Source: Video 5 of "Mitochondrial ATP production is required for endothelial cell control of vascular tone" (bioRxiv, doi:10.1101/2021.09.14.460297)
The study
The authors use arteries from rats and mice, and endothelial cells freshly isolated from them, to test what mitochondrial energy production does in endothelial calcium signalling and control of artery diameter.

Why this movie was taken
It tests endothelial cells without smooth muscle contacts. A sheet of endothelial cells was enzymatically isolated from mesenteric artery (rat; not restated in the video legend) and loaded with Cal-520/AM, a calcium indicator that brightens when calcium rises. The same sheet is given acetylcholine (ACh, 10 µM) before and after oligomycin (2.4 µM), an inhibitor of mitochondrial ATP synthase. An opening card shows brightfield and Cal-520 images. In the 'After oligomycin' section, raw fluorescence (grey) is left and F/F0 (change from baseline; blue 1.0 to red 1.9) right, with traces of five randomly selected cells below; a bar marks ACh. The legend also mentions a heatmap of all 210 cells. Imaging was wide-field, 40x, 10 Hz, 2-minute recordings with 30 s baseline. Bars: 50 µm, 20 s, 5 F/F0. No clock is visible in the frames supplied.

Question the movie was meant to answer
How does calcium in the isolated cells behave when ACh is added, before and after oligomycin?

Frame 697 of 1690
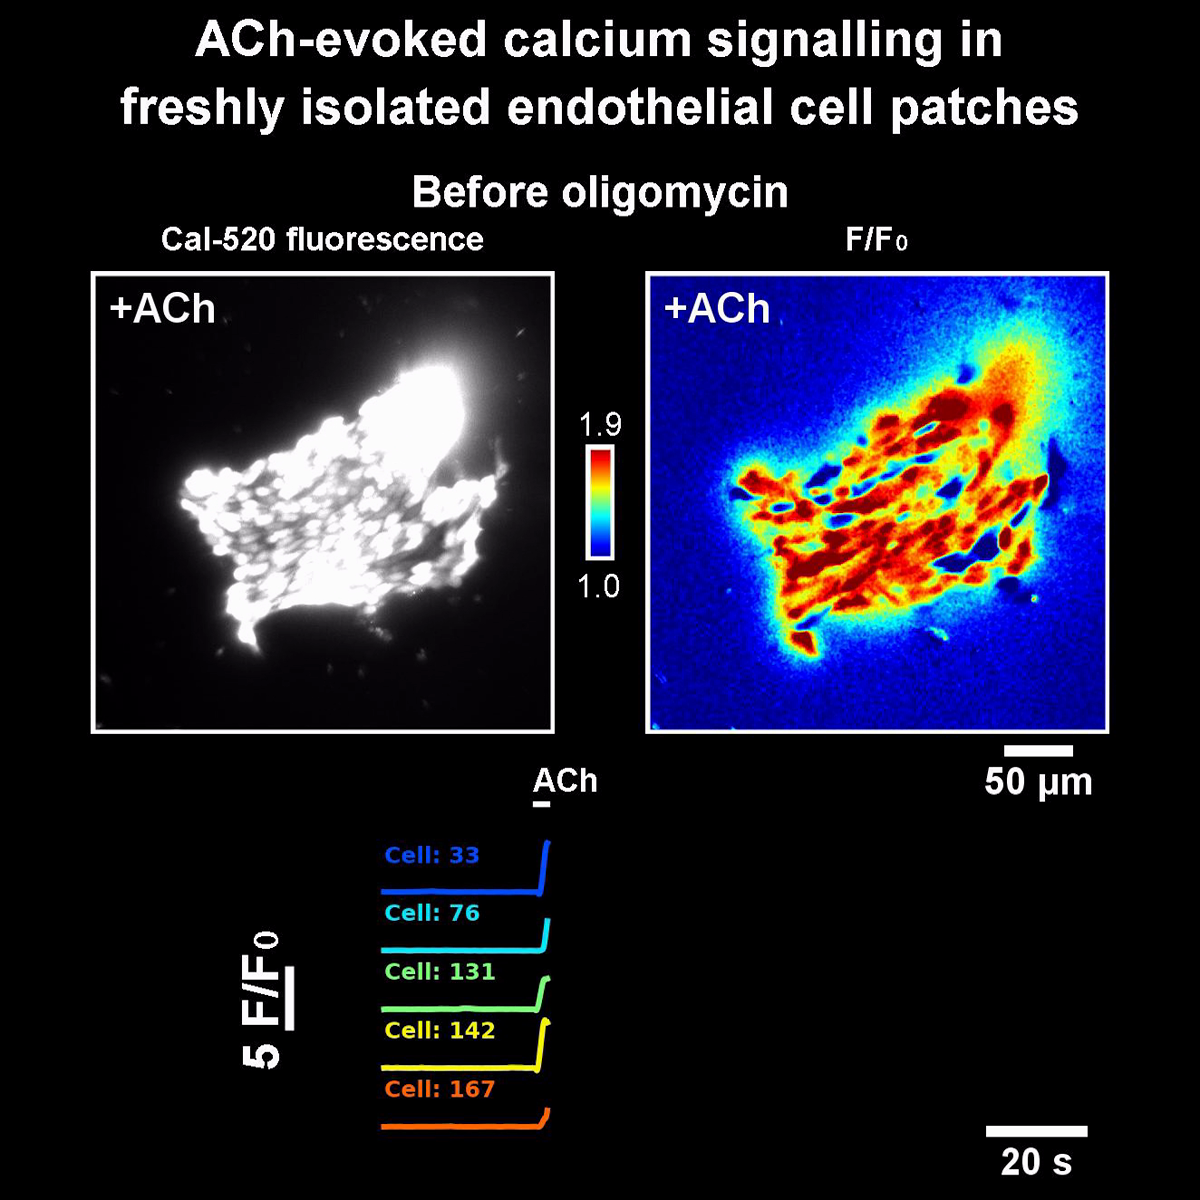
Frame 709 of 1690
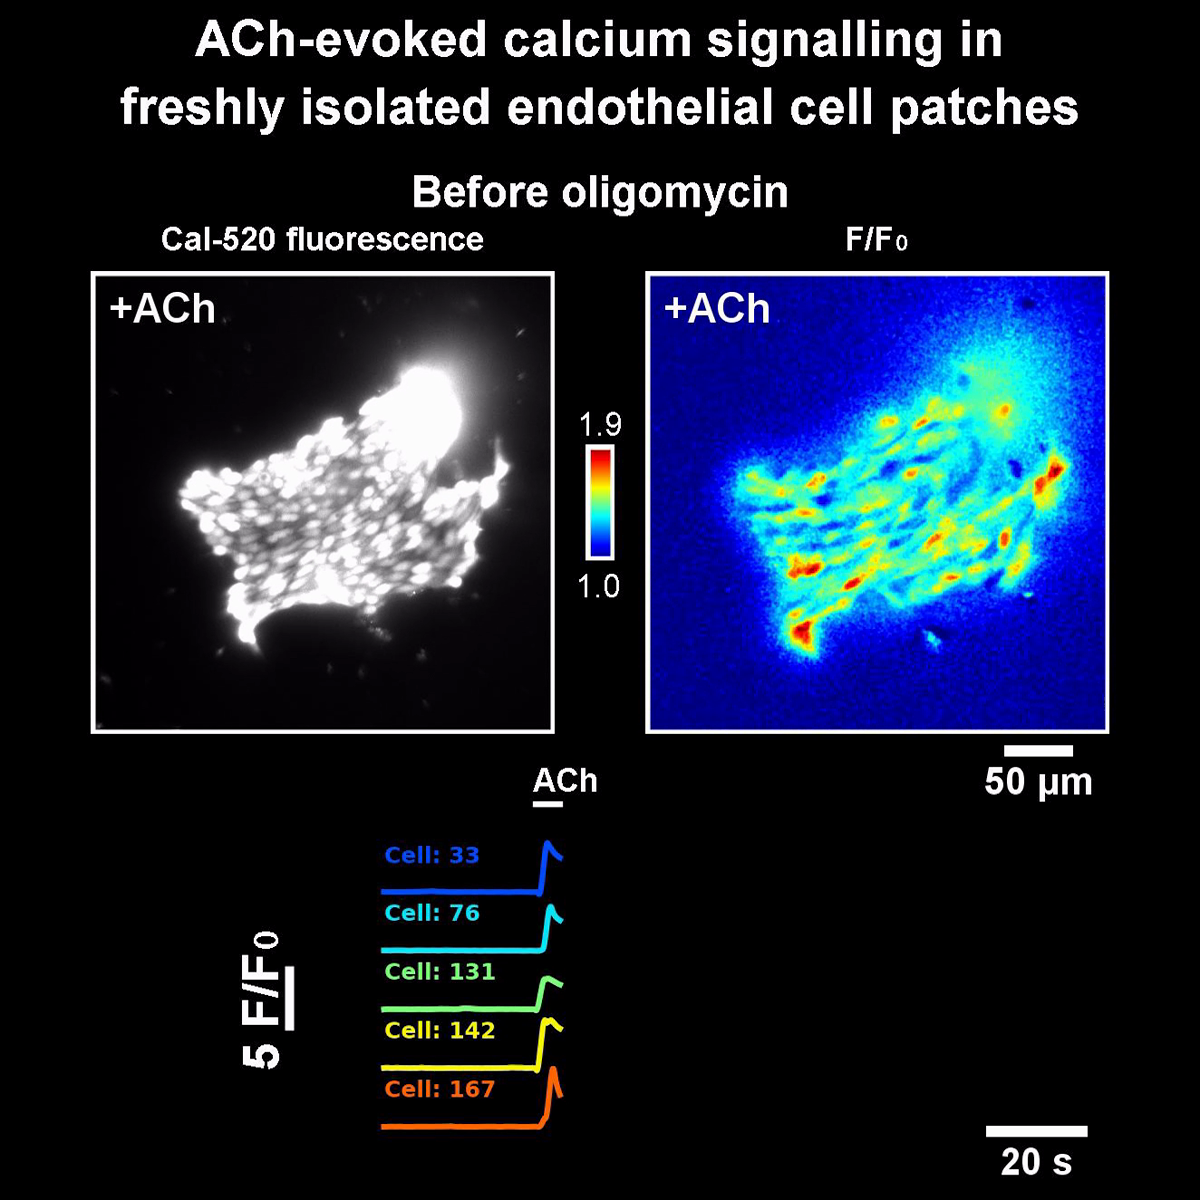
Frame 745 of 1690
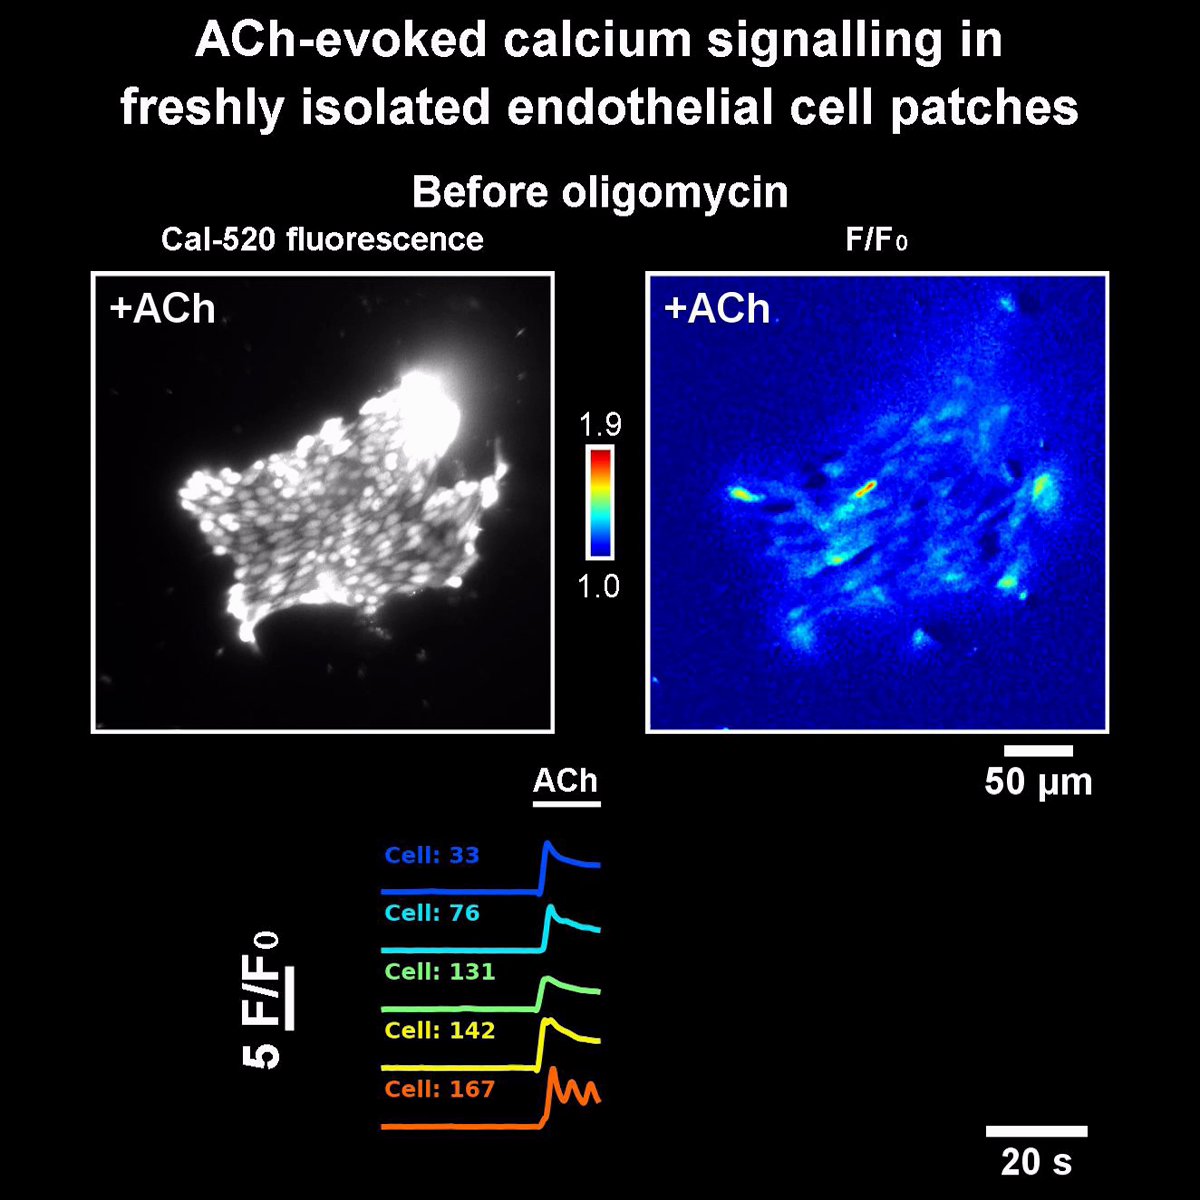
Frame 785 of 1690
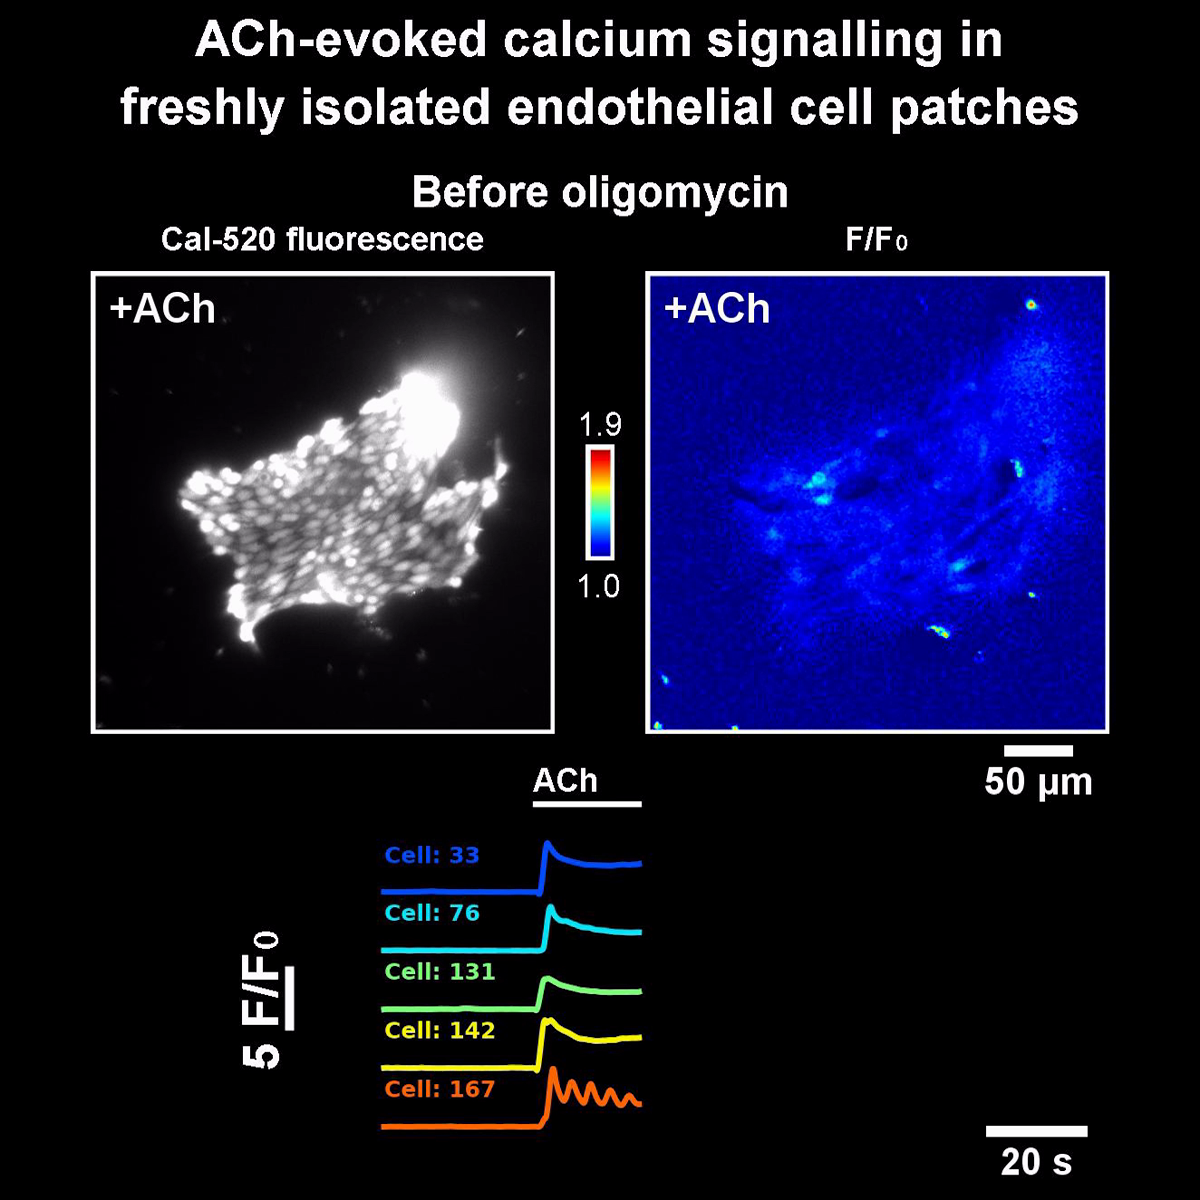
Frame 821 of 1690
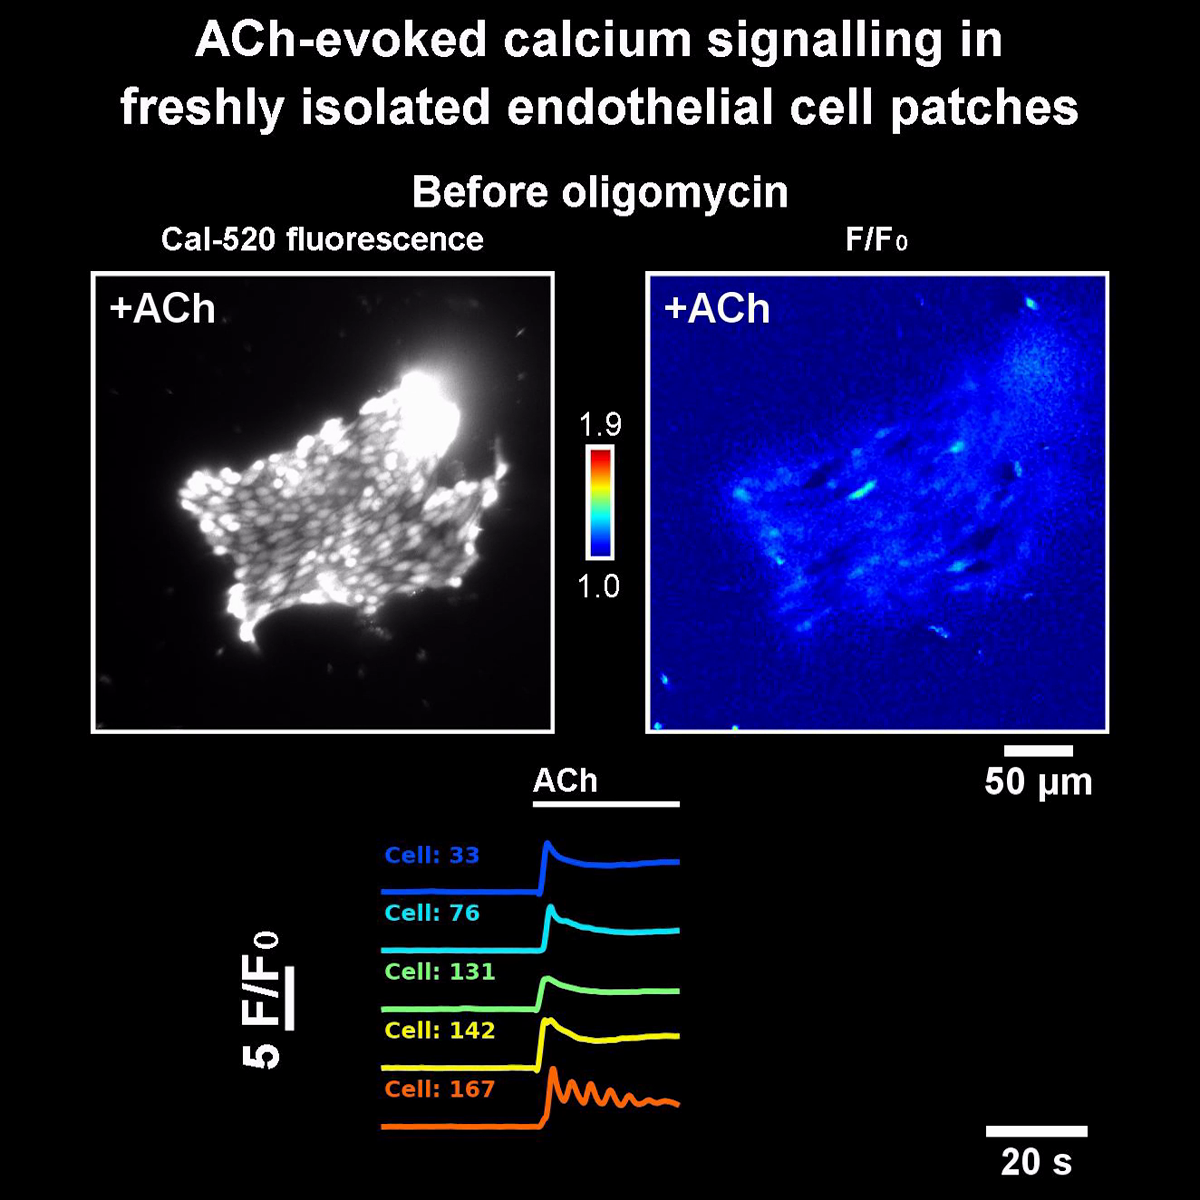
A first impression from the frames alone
Late-recruited cells may be the ones that oscillate, while early cells give a smooth peak and plateau. Frames: cell 167, on the position map, lies at or beside the interior patch still dark at 697 and filled at 709-719. It was the last traced cell to peak and the only one to oscillate; 131, 142 and 33 started early and decayed smoothly. The repeat flares at 821, 857, 1025 and 1088 also lie at or near regions dark at 693-697. Cell 76 started late without oscillating, so the rule is not absolute. Established knowledge: in many cells weak IP3 drive gives oscillations and strong drive gives peak-plateau. Inference: one fixed ACh dose may act as weak drive for some cells and strong drive for others, so a single sheet would show both regimes.

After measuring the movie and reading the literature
Pulsing artery-lining cells are mostly slow starters
In one isolated sheet of artery-lining cells given a single strong dose of acetylcholine, 19 of the 20 cells that kept pulsing were among the slowest quarter to respond, although most slow cells did not pulse; an intact artery showed the same link in a looser, graded form, and the cause was not tested.

The test that would decide the mechanism, several acetylcholine doses on the same cells, is absent from these data. What follows is an association in one isolated sheet and one intact artery.

Given one dose of acetylcholine, some endothelial cells jump to a calcium peak and settle; others pulse. The first reader suspected from five traces that pulsing cells are recruited late. I measured every cell. In the sheet, 19 of 20 cells with three or more repeat peaks fell in the slowest quarter and none in the fastest half. But 33 of the 52 slowest cells did not pulse, so lateness is close to necessary, not sufficient. Time to half-rise correlates with oscillation strength at 0.71 in 87 cells not clipped after the peak and 0.66 in 27 never clipped. The colour panel gives 0.63 over 211 cells, and the link survives corrections for surrounding light, contrast and position, neighbour comparison and local shuffling. The neighbour comparison was not significant in the 27 never-clipped cells alone (0.24). Two corrections to the first reading: cell 167 is late in its main upstroke, not its first rise, and the panel labelled F/F0 is processed, exaggerating dark patches.

Video 4, the intact artery, repeats the link loosely: 5/36, 8/36, 24/36 and 25/35 regions pulse from earliest to latest quarter, and the correlation with half-peak time is 0.66.

The proposed cause is weak drive in late cells. Indirect support: in the Video 4 field, early, smooth cells responded more to flow (-0.32 for latency, -0.49 for oscillation), and flow responses are attributed to endothelial acetylcholine. Early cells in the sheet kept more response after oligomycin (-0.49). Against: pulsing is unrelated to peak or plateau size, flow delays and spontaneous activity do not follow the ranking, few artery cells respond after oligomycin, and HeLa oscillation type did not follow dose. A property downstream of the receptor fits nearly as well. I put drive at about 0.5.

Fig 6B plots smooth and oscillating traces from this sheet; I found no remark on the mixture or its timing. The nearest paper opened, PMC4836367, shows clustered acetylcholine sensitivity and later recruitment of insensitive cells. What remains is the within-dose link between delay and pulsing, an expected extension of established ideas that older literature outside the search may already hold.

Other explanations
1. ACh arrives later in regions that happen to oscillate. For: latency and oscillation are spatially clustered (0.46, 0.52); latency varies with position in Video 4; the neighbour-corrected test in the 27 never-clipped cells was 0.24 and not significant. Against: 0.52 relative to neighbours in 211 and in 143 regions; survives position. About 0.1 as main cause.
2. Optics: light from early neighbours makes a mixed region cross threshold early and blunts its oscillation. For: widefield, foot in 167, higher local contrast does not mean more oscillation but contrast is weakly related to it (-0.17). Against: partial 0.63, surround-subtracted 0.72 and 0.68. About 0.07.
3. Clipping or display processing. For: both are present. Against: never-clipped raw 0.66, panel for clipped cells 0.59, repeated in Video 4. About 0.03.
4. A property downstream of the receptor (PLC isoform mix, IP3-receptor sensitivity, store refill, ATP supply) sets both slow rise and oscillation. For: no relation to amplitude; PMC3903530. Against: nothing decisive; the flow result fits this as well if IP3 receptors are less sensitive. About 0.3, not separable here.
5. Late cells are recruited by neighbours through gap junctions. For: two-step upstrokes; late recruitment in PMC4836367. Untested here; can coexist with low drive.

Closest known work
Nearest: PMC4836367 (opened; ACh in intact arterial endothelium). Same: cell sensitivity to ACh varies over orders of magnitude, like-sensitivity cells cluster, sensitive regions have more M3 receptor, low-sensitivity cells are recruited later, timing spread narrows at high dose, oscillations occur in various cells. What is left as new: within one dose, which cells oscillate is linked to how late they rise; I did not see this in the passages read.
PMC3903530 (opened; HeLa, histamine). Same: cell-specific sustained or damped oscillation, sustained oscillators have lower IP3. Differs: no latency link in passages read; argues against receptor sensitivity.
PMC5660282 (opened; astrocytes). Same: model in which IP3 rise time changes the response-type mix, longer rises giving more multi-peak responses. Differs: latency set aside.
PMC5157078 (abstract only): flow responses from ACh released by endothelium. PMC6341391 (abstract only): mitochondrial ATP and endothelial IP3 signalling.
From memory, untested: Rooney and colleagues on hepatocytes (cited in PMC3903530) and textbook dose dependence of oscillation versus plateau. Older hepatocyte, acinar and endothelial work outside the open set may already contain the link.

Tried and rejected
Could not be run: ACh dose series, repeat application, more sheets, original 10 Hz unclipped data.
Went against the reading: neighbour-corrected latency in 27 never-clipped cells 0.24, p=0.23; oscillation vs peak, plateau and baseline all near zero there; flow latency vs ACh latency 0.09 and vs oscillation 0.22, both not significant, 49 cells; spontaneous activity vs latency -0.10 and vs oscillation -0.04, and baseline activity before ACh -0.05 and -0.14, none significant; oligomycin survival vs oscillation -0.35, p=0.08 in never-clipped cells; weaker link with a low threshold, 0.48 in Video 5 and 0.46, partial 0.37, in Video 4.
Rejected: reading the colour panel as true F/F0; a 1.3-fold threshold as the only latency, since most cells cross within one sample.
Limits: latency and peak thresholds were chosen during analysis, not beforehand. 212 regions for 210 cells (Video 5) and 212 for 196 (Video 4), so some are split or spurious; 69 of 212 Video 4 regions were left out of the main test, and all 212 gave 0.53 for half-plateau latency. Clustering makes p values too small. Fig 6B traces were read by eye. One script failed and was rerun.

